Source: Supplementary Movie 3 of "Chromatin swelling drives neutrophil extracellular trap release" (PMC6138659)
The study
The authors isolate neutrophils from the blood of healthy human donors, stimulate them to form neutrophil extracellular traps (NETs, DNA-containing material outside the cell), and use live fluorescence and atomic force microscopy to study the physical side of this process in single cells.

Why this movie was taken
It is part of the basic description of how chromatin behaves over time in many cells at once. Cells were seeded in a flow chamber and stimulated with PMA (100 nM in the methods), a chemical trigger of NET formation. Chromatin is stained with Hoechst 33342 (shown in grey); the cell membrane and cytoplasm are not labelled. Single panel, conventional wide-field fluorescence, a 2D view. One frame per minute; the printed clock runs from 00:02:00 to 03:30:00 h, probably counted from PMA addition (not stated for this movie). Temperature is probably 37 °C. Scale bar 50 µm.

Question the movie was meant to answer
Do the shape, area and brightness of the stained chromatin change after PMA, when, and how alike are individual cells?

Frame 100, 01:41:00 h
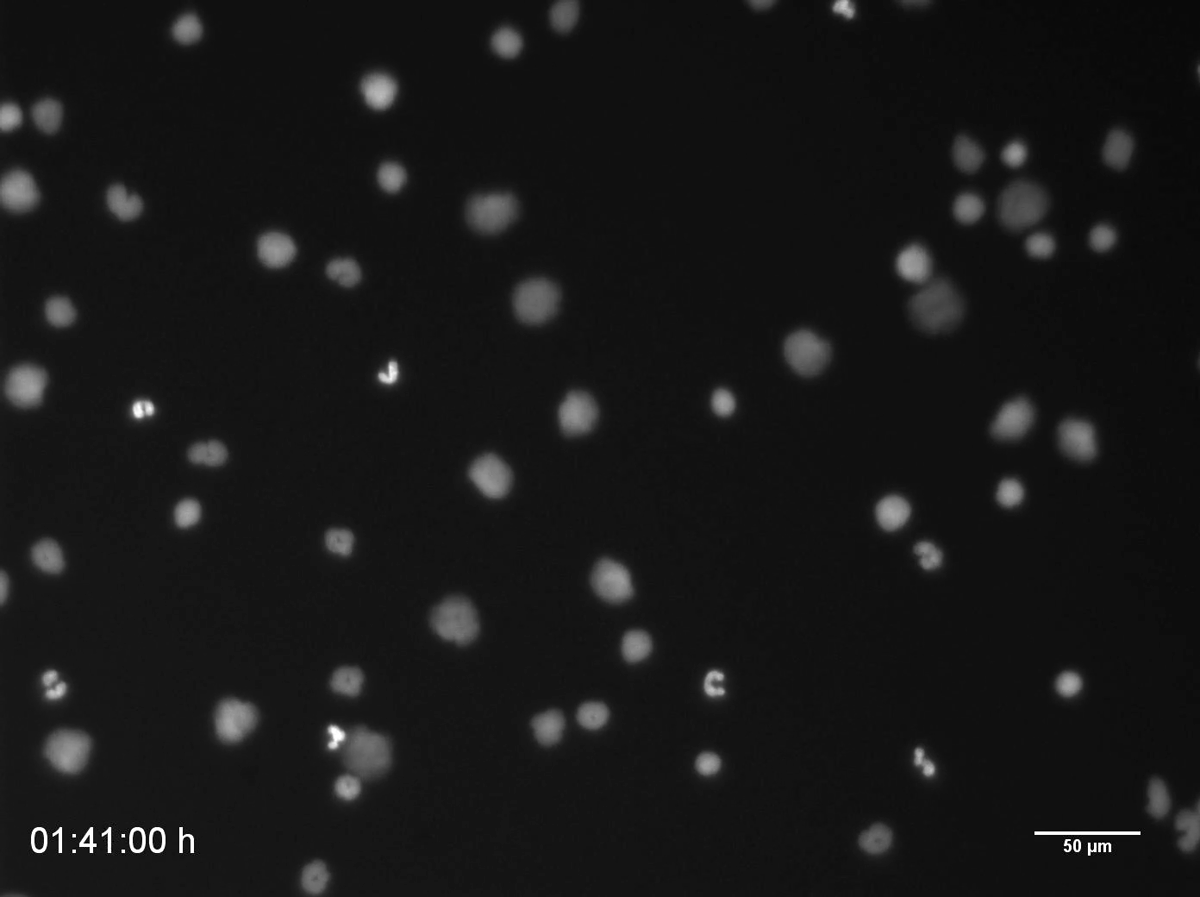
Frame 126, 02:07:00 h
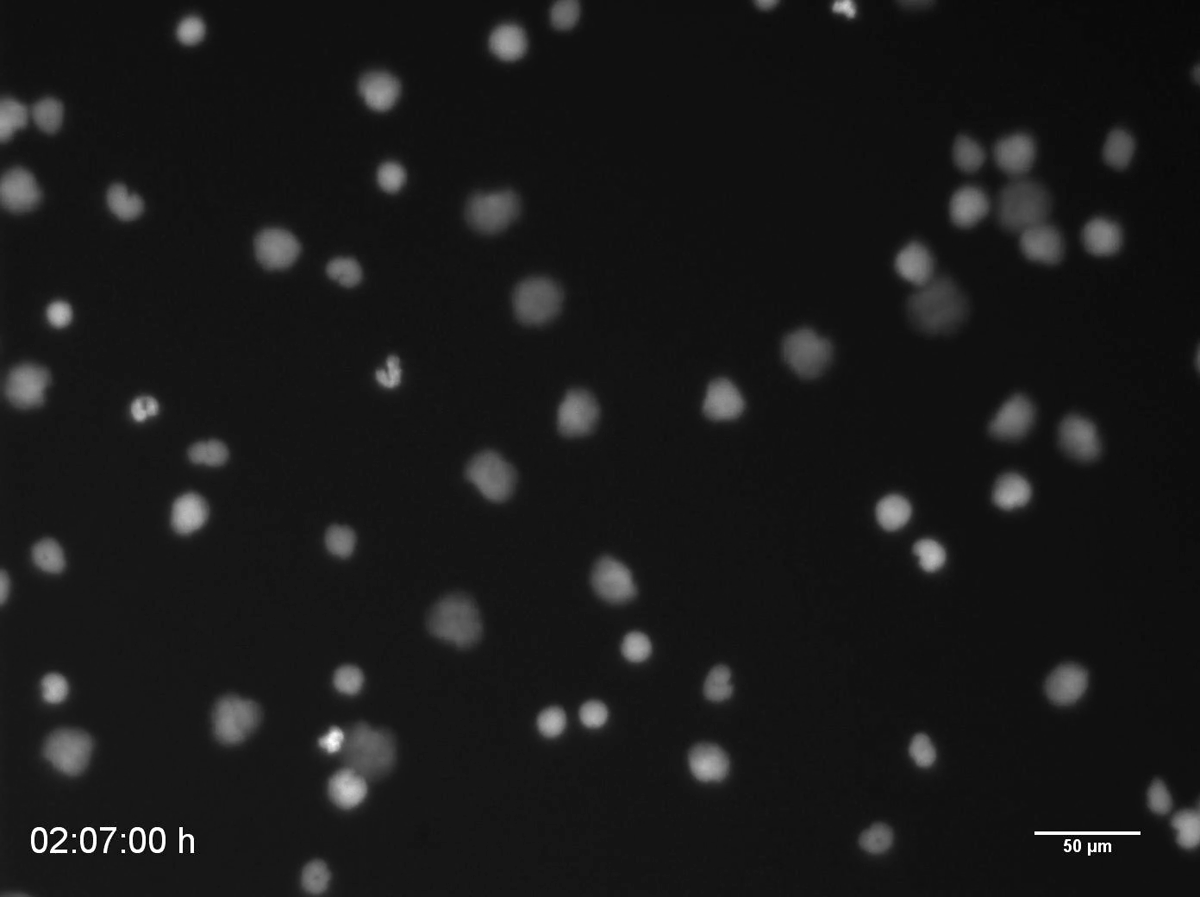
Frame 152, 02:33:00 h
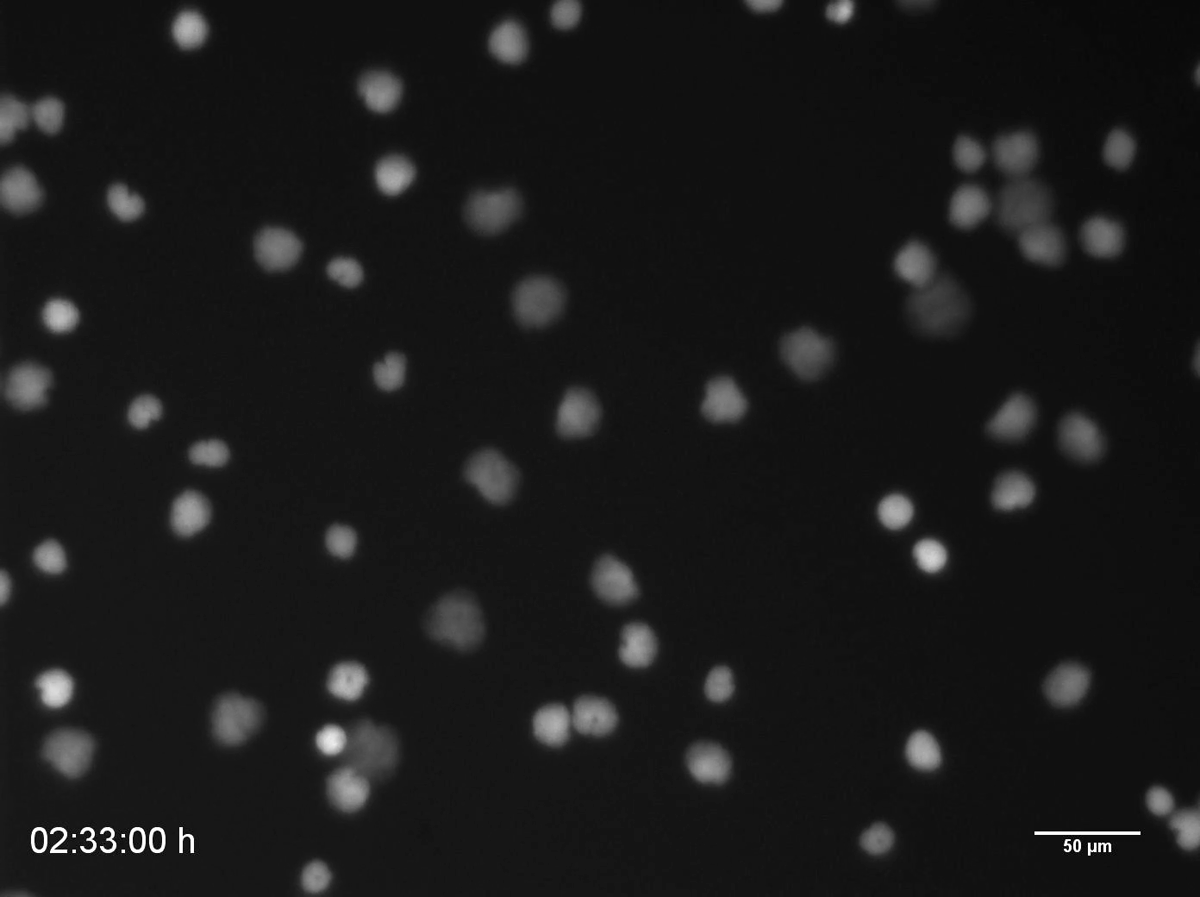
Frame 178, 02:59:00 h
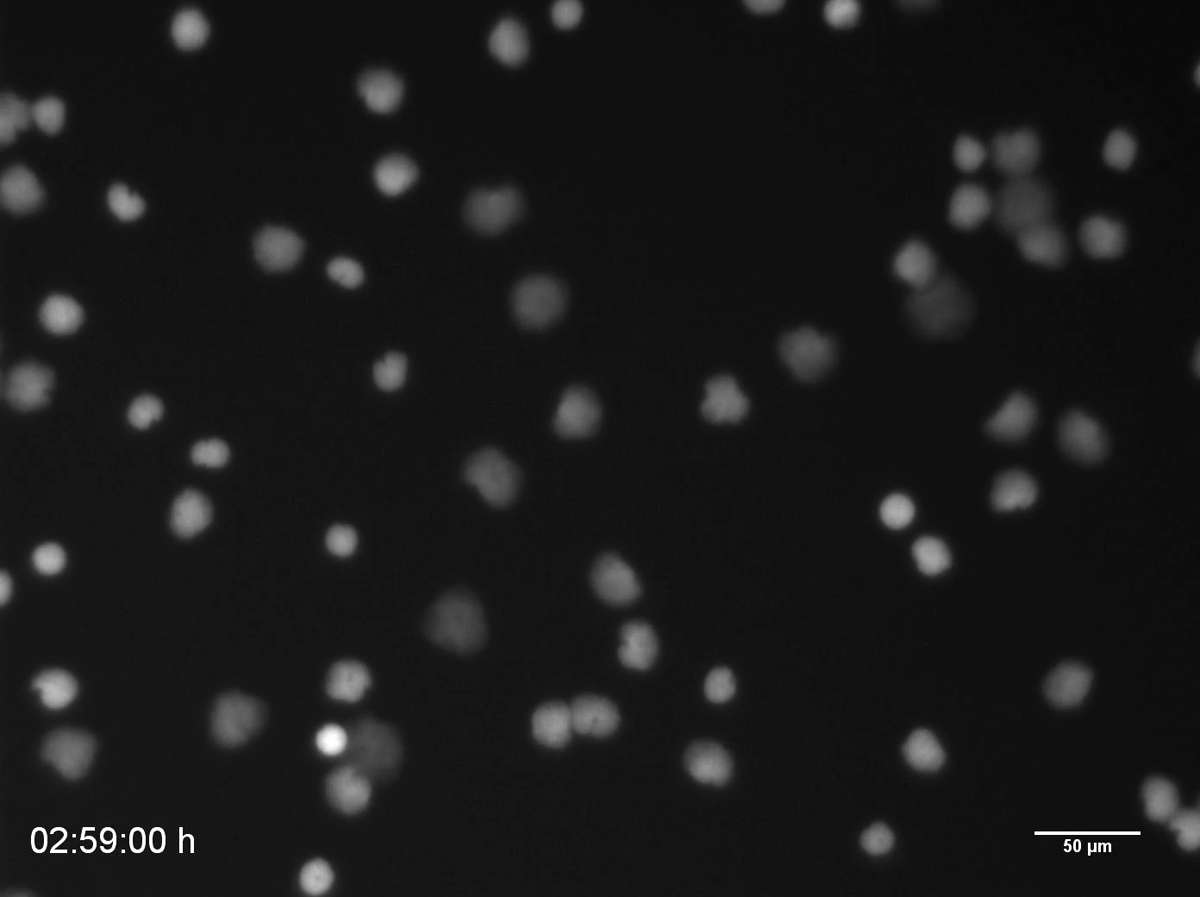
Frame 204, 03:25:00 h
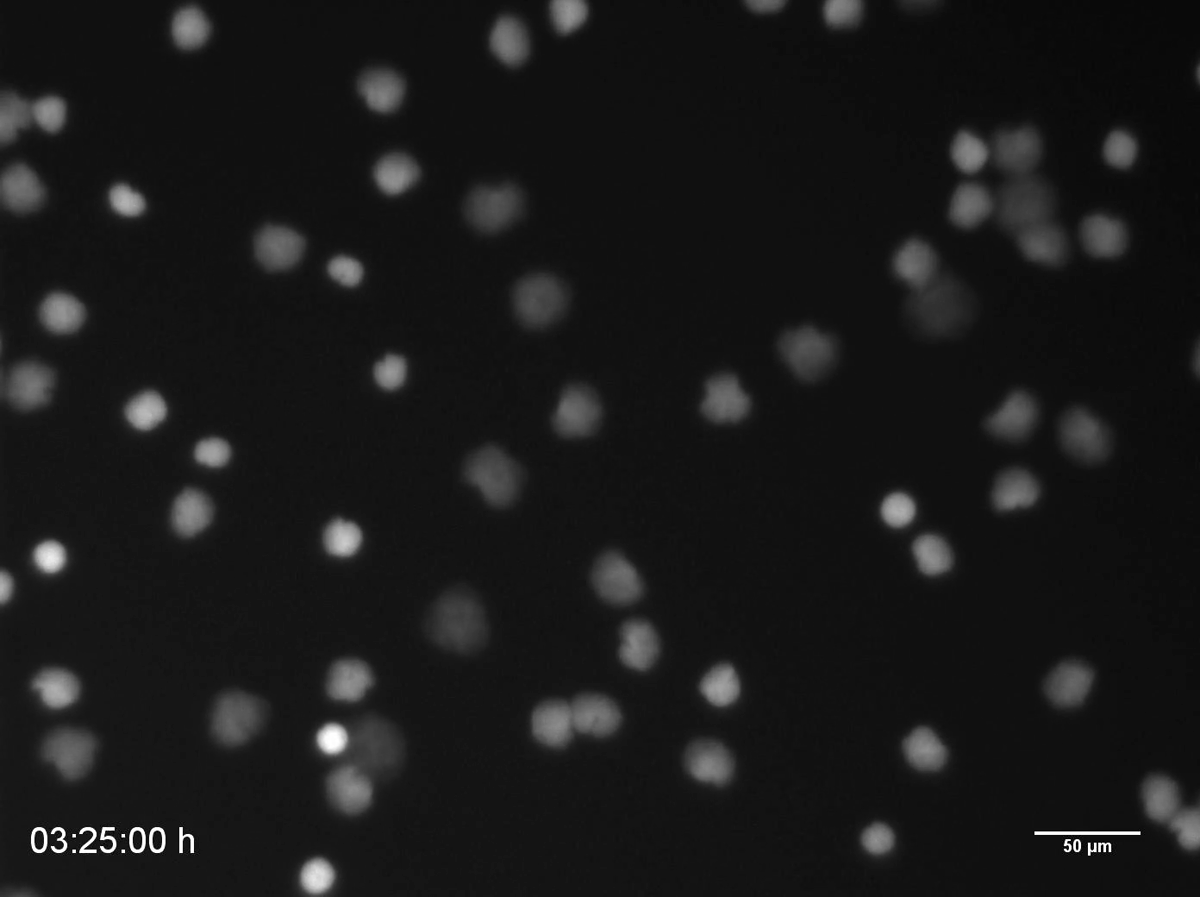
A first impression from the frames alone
Dye gain and chromatin expansion can separate: some closed discs brighten gradually. Seen: total Hoechst signal usually jumps as chromatin expands, but some discs gain it slowly over 20 min or more. One stays a small disc while brightening from about 2:48 to 3:30. Another expands only well after its signal has risen. Inference: the membrane may become leaky before the cortex gives way, giving two separate barriers. Rounding into a thicker body, or improved dye binding to loosened DNA, could also raise signal without any leak.

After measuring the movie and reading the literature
Some neutrophils brighten slowly before their chromatin spills
In one PMA movie the DNA dye signal of most neutrophils jumped within one or two minutes as the chromatin burst outward, but in 8 of 47 it climbed over 20 to 55 minutes in a body that had not yet burst, possibly because the cell had become leaky first.

Neutrophils making NETs loosen their chromatin inside the cell, round up, then burst. In this movie no dye reports leakage, so whether membranes opened early is inferred.

Total Hoechst signal nearly always creeps up by about half a percent a minute. In 39 of 47 cells with an event it then jumps as the area jumps; 36 could be timed and all took 1-2 minutes. In 8 of 47 it climbs as a sigmoid over 22-54 minutes, with nothing between. Seven of 46 remain if cell 47, clipped and touching a neighbour, is dropped. The first reader's observation is confirmed, and is not confined to the left of the field.

How far do signal and expansion separate? In 3 of 8 (36, 57, 35) the half-maximum area hardly changed during the ramp. In 5 of 8 it grew by x1.25-2.1, so the two overlap. Cell 35 is the only complete case: 99% of its gain came before it expanded at 2:51-2:54, and expansion added none. Cells 43, 49 and 2 had 72-81% beforehand and the rest at the jump; the other four had not jumped by the end. In step cells 2% came beforehand.

Does loosening or rounding raise the signal by itself? In 29 step cells, x1.7 decondensation barely altered the drift, and rounding raised it only to 0.0070 per minute. Ramp and step cells reach a similar ceiling and cells without an event mostly stay lower. I therefore favour early passage of dye, at about 0.6. Changed dye binding (0.2) and loss of efflux (0.12) stay open. The cortex as second barrier is untested.

Repeats speak against a general rate. Other PMA panels gave 0 ramps in 16 clean cells, about a 5% chance at this frequency, and the 37 C panels are a crop of this movie. With calcium ionophore 2 of 7 cells show a later area step without gain, but their rise overlaps decondensation. Edges of cells 57 and 32 soften by 20-25%, so slight blur is possible there.

The paper times events by area and normalises total intensity; Figs. 1, 4, 6, Supplementary Fig. 3 and the passages searched do not report this. Figs. 2, 3, 5, 7 and Movies 4-6 were not viewed. Gradual leak before rupture is already stated in PMC10285529; Thiam 2020 could not be opened. What remains new is the gap in rise times within one dish. Adding an impermeant dye would decide the cause.

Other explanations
1. Better dye binding to changed DNA, about 0.2. Against: in 29 step cells with a clear P2, x1.7 decondensation added only 7.6% in total signal (slope 0.0041 before, 0.0048/min during). For: 5 of 8 ramps and the ionophore gains overlap spreading, and a later chemical change such as histone loss could give the same ceiling.
2. Loss of dye efflux or energy without a hole, about 0.12. May explain the universal slow drift; a late sigmoid in single cells would need sudden pump failure. Untested.
3. Rounding into a thicker body, about 0.05. Slope during rounding rose to 0.0070/min: small and unexplained, but far below a ramp.
4. Focus, lamp, saturation or threshold, about 0.03. Against: fixed apertures, neighbours, edge sharpness of 35 and 36. For: softening in 57 and 32, clipping in 47.
5. A different death (necrosis-like or pyroptosis-like) in ramp cells. This is compatible with a leak, is not exclusive of the best explanation, and cannot be separated here.

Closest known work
PMC10285529 (Trapalyzer 2023), opened, passages read: the membrane 'gradually increases its permeability' before it finally ruptures; variable impermeant-dye signal in cells not yet NETs is read as gradual permeabilisation. Same: leak before rupture, human neutrophils. Differs: fixed time points, E. coli and a benchmark set; no single-cell step-versus-ramp traces in the passages read.
PMC7132277 (Thiam 2020): not available, title seen in a check. From memory, progressive permeability before rupture after ionophore: a lead only.
PMC10418979, PMC5423591: search results only, not opened; either could hold such traces.
PMC12547243: search abstract only; pores alone do not cause full rupture in pyroptosis.
Left as new: the rise-time gap (1-2 versus 22-54 min) among cells of one PMA-treated dish.

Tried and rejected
A first segmentation gave no output and was replaced. Automatic peaks in a check for cells 29, 35, 42 and 43 were mis-segmentation jumps and were discarded for fixed apertures; three PLL-g-PEG tracks with broken segmentation are left out of the 16. Rejected as main cause: rounding, whole-field focus or lamp change. Saturation is rejected except in cell 47. The 37 C panels were rejected as a repeat (same cells). Corrected from the first draft: about 18 repeat steps is now 16 clean ones, and the 5 of 8 ramps whose area also grew are now stated.

